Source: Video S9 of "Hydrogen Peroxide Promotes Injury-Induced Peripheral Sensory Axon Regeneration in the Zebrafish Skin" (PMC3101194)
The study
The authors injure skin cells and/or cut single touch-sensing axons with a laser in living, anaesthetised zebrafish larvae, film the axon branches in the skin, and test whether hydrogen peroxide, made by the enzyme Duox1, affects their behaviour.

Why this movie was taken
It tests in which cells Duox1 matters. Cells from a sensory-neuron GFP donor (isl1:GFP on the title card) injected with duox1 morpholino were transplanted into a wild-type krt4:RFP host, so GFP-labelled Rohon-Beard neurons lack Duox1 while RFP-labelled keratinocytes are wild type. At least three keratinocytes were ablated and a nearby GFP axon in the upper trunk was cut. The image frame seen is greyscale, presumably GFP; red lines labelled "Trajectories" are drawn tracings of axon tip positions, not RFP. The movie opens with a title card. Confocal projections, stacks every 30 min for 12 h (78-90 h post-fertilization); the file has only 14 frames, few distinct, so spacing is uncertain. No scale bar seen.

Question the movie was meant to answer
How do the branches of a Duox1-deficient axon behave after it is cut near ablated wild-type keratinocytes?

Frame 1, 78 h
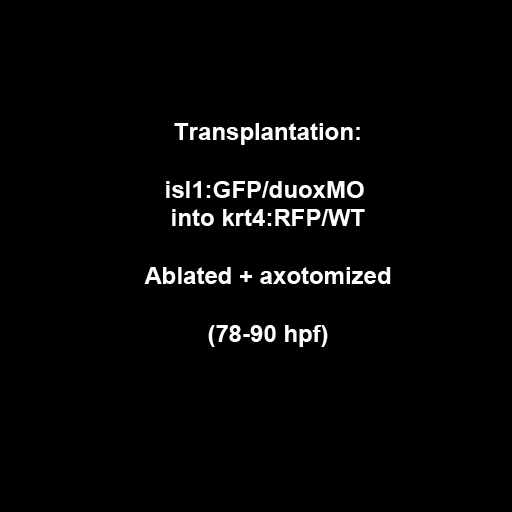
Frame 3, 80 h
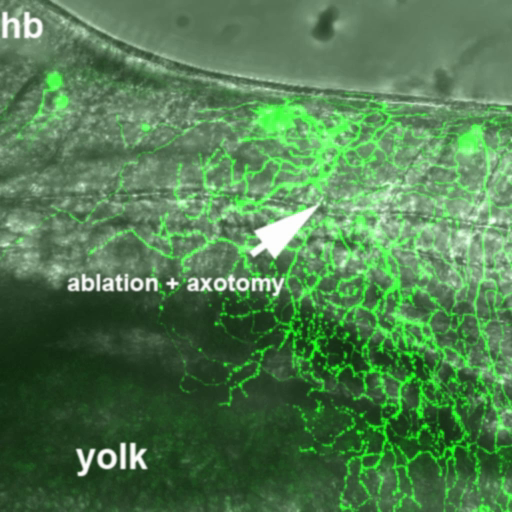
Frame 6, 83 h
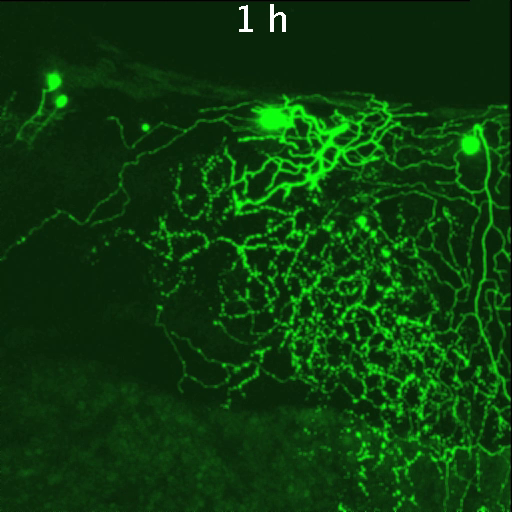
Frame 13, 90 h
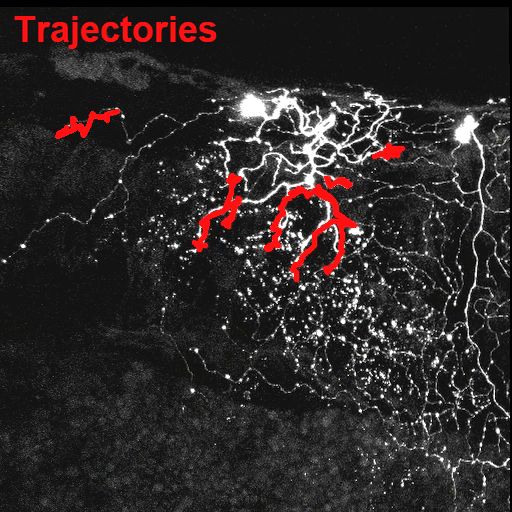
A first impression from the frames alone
Two rostral GFP cells are absent from the last view, and an uncut branch has advanced toward the skin their processes occupied. Seen: two bright round cells with short descending processes lie near the hindbrain in the overview and at 1 h, but not in the final view. The far rostral skin axon below keeps nearly the same place and bends, so simple drift of the whole field does not easily explain the loss. The drawn track shows an uncut branch advancing in a zigzag toward the former position of those processes. Established: touch-sensory arbors limit each other by repulsion, so loss of a neighbour can free territory. Inference: the advance could be release from a neighbour rather than a response to the distant cut. The cells may instead have died, lost GFP, moved out of the z-range or shifted past the image edge. Deep tissue shifts rostrally more than the skin here, so this last option is real.

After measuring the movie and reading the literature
Fading cells did not start nearby branch growth
Two nerve cells near the fish's hindbrain fade during the movie, probably because they drift out of the imaged depth, but the skin branch beside them was already growing before they faded, so their fading did not start it.

The deciding test for why the cells fade, following them through the z-planes, cannot be run: only projections exist. The order of events can be tested, and it contradicts the first reader's causal reading. All of this rests on one movie, two cells and one branch tip.

The file holds seven time points from 1 to 10 h. With the skin registered, the spared tip is 9 px from its start at 2 h and 24 px at 4 h. At 4 h both cells are still saturated and their processes are as bright as at 1 h (contrast 98 against 89). The processes fade between 4 and 5 h; the bodies collapse only between 8 and 10 h. Growth therefore began before any visible loss, which is the refutation the first reader set. Nor did it speed up overall: path speed was 8.9 px/h before the processes faded and 9.2 after, and net speed fell from 8.0 to 2.8. Against this, the two fastest intervals (4-5 h and 7-8 h) come at and after process fading, so a small later contribution is not excluded.

The cells are not gone. Both persist as blurred ghosts at 10 h, inside the frame, and one faint spot remains in the last view. They slide 13-18 px while the skin slides about 3, and they do not bead as the severed arbor does. This suggests deeper tissue leaving a preset depth range, as the group's protocol would allow. It is inference. Some general dimming is measured too: skin-axon points lose 31-59% by 10 h, and other somata lose saturated area. Bleaching may add to the fading, but it does not explain the processes losing over 80% in an hour when skin points lost 9-12%. A width test for defocus was weak: one process widened, the other gave no usable answer.

Why the branch grew is untested. Tips here are active at baseline and more so after injury, and in S4 an unsevered branch advances with no such cells in view, though beside an amputation. This tip starts far from the cut, and the paper finds fin wound signals act at short range, so injury is not an obvious cause. Release is an unlikely one: at this age, loss of a trigeminal ganglion yields almost no growth by uninjured axons (PMC2805760), though those are not trunk neurons.

Fig. 7B shows the same cells at 3 h, no obvious pair at 12 h, and the same track. What remains is real growth that the authors drew, a probable imaging artefact, and no supported link between them.

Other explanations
1. Release by the visible cells' loss: about 4%. Against: timing and no overall acceleration; at 78 hpf ablating a trigeminal ganglion gave 0.5 um/h/tip of contralateral growth. For: fastest intervals at 4-5 and 7-8 h; heading roughly toward the cells. A minor later contribution cannot be excluded.
2. Cell death: about 10%. Against: no beading or fragments, while the severed arbor in the same frames beads. For: processes dim before somata.
3. Bleaching or GFP loss as main cause: about 7%. For: measurable general dimming. Against: processes lost about 82-88% between 4 and 5 h, when two skin-axon points lost 9-12%; the cells also blur and shift.
4. Past the image edge as sole cause: below 3%; ghosts lie at x 36-41.
5. Passive transport of the tip: below 5%; proximal bends register to within a few pixels while the tip moves 40-52 px.
6. Injury signal drives this branch: open. For: tips are more active after injury (54.92 against 32.47 um/12 h). Against: the tip starts roughly 230 px from the marked cut (estimate from the arrow), and the paper finds fin amputation acts at short range (Fig. 3).

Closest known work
PMC2805760 (opened, passages), nearest: neighbour removal lets uninjured axons invade at 30 hpf (5.7 um/h/tip) but hardly at 78 hpf (0.5). Same: neighbour loss and uncut larval skin axons. Differs: deliberate ablation, trigeminal neurons, contralateral ganglion.
PMC3101194 (source, opened): same movie, cells visible in its figure, same track.
PMC2726581 (opened, passages): same imaging method, preset z limits; not about these cells.
PMC7607007 (opened, passages): hindbrain skin-sensory neurons in rhombomere 7/8; a possible identity, untested.
PMC11007315 (search listing only): collateral sprouting in mouse; general parallel.
Left as new: nothing biological; only the timing check on this one movie.

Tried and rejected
Two tip traces failed (dim gaps; wrong branch at the mask edge) and were replaced by a box-limited trace checked against; at the strictest threshold that trace still broke at 5, 7 and 10 h, so the median of three thresholds was used. Phase correlation of the cell box at 10 h (17 px, error 0.55) was replaced by centroids. My earlier statement that the skin branch keeps its brightness was withdrawn: a check gave about 6% loss over a region, but a check gave 31-59% at two points. A third width-measuring point missed the axon and was dropped. S1/S2 track lengths were rejected as controls (merged tracks, unknown scale, drift). No micrometre conversion was made. Which neuron owns the rostral branch was not established.

